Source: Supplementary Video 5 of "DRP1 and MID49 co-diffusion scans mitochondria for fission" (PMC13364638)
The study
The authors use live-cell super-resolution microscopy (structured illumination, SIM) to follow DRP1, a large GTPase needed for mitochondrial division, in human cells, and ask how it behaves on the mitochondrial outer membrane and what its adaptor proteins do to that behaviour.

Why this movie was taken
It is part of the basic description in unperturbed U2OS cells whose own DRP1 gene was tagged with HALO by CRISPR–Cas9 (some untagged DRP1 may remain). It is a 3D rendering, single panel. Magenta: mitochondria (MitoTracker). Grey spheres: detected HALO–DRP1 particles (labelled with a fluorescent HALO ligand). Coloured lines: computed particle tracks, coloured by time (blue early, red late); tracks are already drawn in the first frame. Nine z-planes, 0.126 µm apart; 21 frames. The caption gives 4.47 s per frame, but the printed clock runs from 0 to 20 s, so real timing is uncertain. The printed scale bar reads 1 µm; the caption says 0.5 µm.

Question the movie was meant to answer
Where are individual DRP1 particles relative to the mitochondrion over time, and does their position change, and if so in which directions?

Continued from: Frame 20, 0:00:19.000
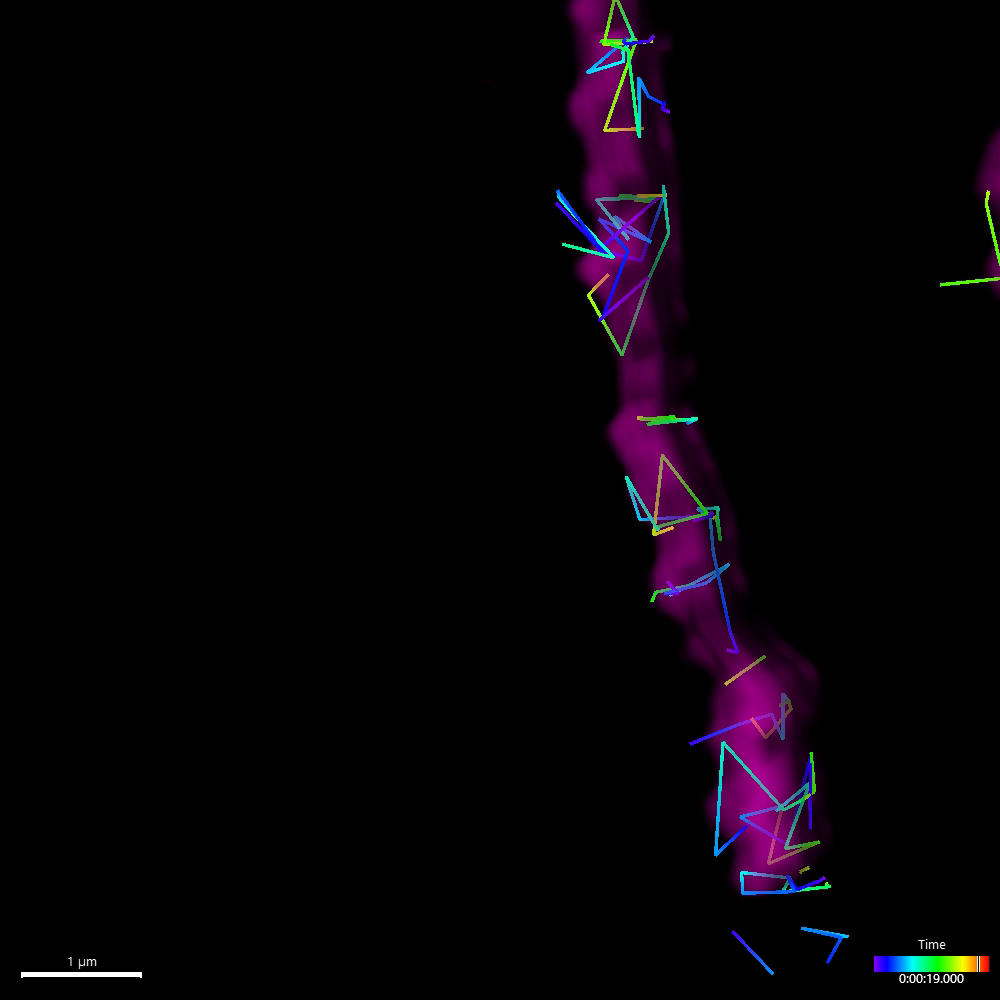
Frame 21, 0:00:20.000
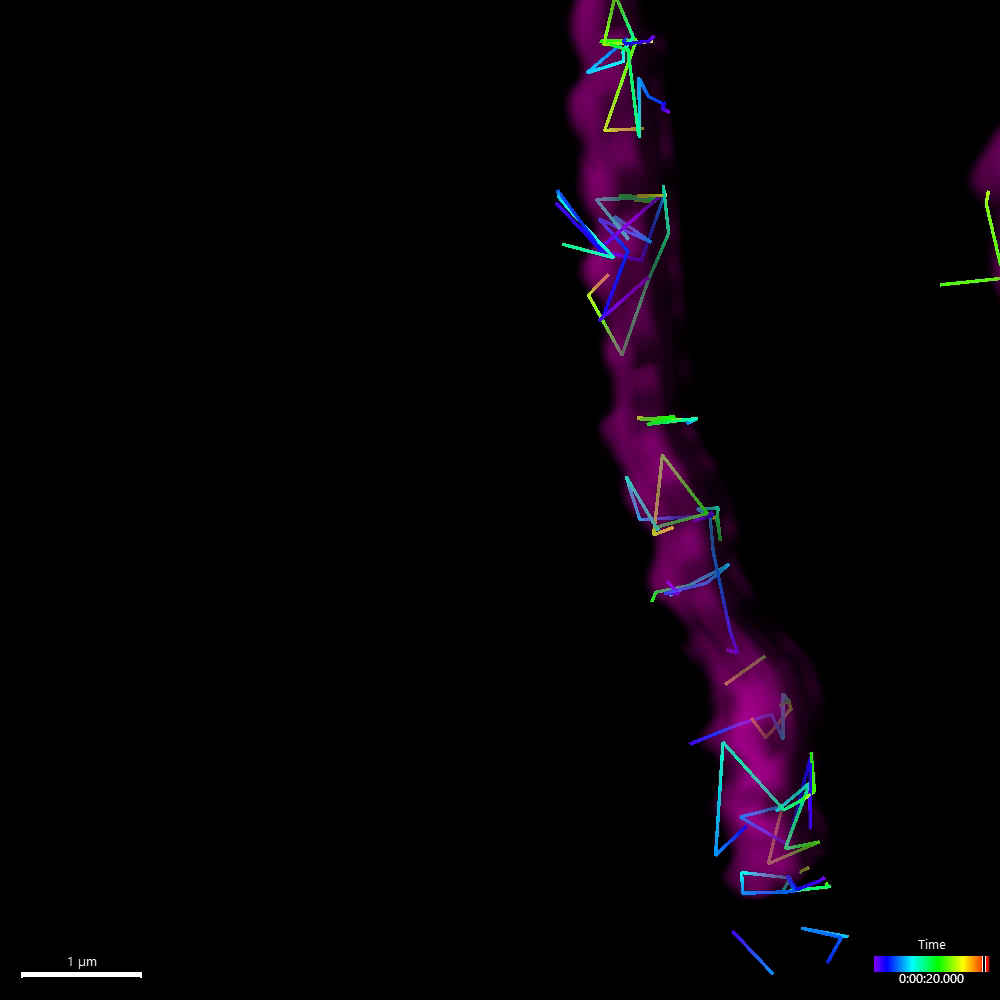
The mitochondrion keeps flexing without dividing, and DRP1 is still undetected, so this last step shows only organelle movement. The outline around and just below the upper neck shifts sideways by only about 0.05 µm, away from the opposite flank. At the start of the lower segment, the shoulder becomes rounder but still reaches as far outward, so the bend persists as a broad bulge without a developing break. Cytoskeletal forces, or slight rolling or tilting, probably drive this. The neck signal looks uneven, but a continuous strip still joins both sides.

The tracks are not corrected for such flexing, so it can contribute to short steps of about 0.2 µm. It cannot readily account for the reversals and opposed steps of 0.4–0.7 µm. Those support DRP1 assemblies changing position both along and across the mitochondrion, although site exchange and linking errors remain possible.

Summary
DRP1 is a cytosolic GTPase. From other work, adaptors recruit it to the mitochondrial outer membrane, where its oligomers can constrict the tubule, though many never lead to division [PMC4755738]. Here, between seven and thirteen DRP1 assemblies occupied one mitochondrion while detection lasted. At 0:00:00 nine were spaced mainly along one flank. By 0:00:05 there were twelve, several of which had crossed the tubule in opposite directions. Reversals followed, notably by 0:00:08, and one assembly moved lengthwise to the thin neck at 0:00:11, then was next tracked back on the bulge. Counts rose and fell as assemblies were lost and regained, probably through a mixture of fluctuating size, exchange with cytosol and missed detection. No DRP1 was detected from 0:00:17, most likely because detection ended: in a second rendering of the same data (Supplementary Video 4), all three mitochondria in view lose their particles together. The mitochondrion narrowed around 0:00:10, its lower tip drew back and a shoulder formed at the start of its lower segment from 0:00:16, but no division was visible by 0:00:20. Clock times may understate real intervals, so I infer no speeds. Distances follow the printed bar; Video 4's bar makes the same separations about 0.6 times as long.

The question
Largely answered. DRP1 assemblies lie on or at the edge of the MitoTracker signal, as expected for the outer membrane, and their positions change both along and across the mitochondrion. Crosswise movement is clearest at 0:00:05–0:00:08, where neighbours oppose each other or reverse. Lengthwise movement shows at 0:00:02 and in the run to the neck ending at 0:00:11; at 0:00:14–0:00:15 one track does both. Some assemblies stay put for several time points. Whole-organelle drift cannot explain the opposed steps. Supplementary Video 4 shows this mitochondrion from another angle: particles on one flank here tend to be in front there, and those on the opposite flank veiled behind. The assembly that crosses at 0:00:05 and returns by 0:00:08 goes from front to veiled and back. Crosswise steps therefore probably carry DRP1 between faces of the tubule, as travel around it would. Because both renderings use the same detections, and positions are widely spaced in time, site exchange and linking errors remain possible.

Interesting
1. Just below the neck, one DRP1 track spans about 0.5 µm across the tubule with little lengthwise movement (0:00:04 to 0:00:16). A ring-like barrier, perhaps an ER contact, might confine it. Confidence is moderate for the pattern, low for the cause. Faster imaging with an ER marker, viewed end-on, would test this.

2. DRP1 repeatedly appeared around one spot beyond the upper bulge's MitoTracker edge, between 0:00:01 and 0:00:09. It may be a reused site on an outer-membrane protrusion or nearby ER or peroxisome. Confidence is low to moderate, since channel misalignment could contribute. Outer-membrane, ER and peroxisome markers, with registration beads, would distinguish these.

3. The lower tip drew back roughly 0.9 µm after 0:00:07, about 0.6 µm of it after 0:00:10, leaving earlier DRP1 tracks beyond it. In Video 4 the opposite end advances much less, so the organelle mainly shortens rather than sliding. Retraction could crowd or shed tip assemblies; tilting in depth is an alternative. Confidence is moderate for the change, low for any DRP1 effect. Deeper z-stacks and microtubule or actin perturbation could test it.

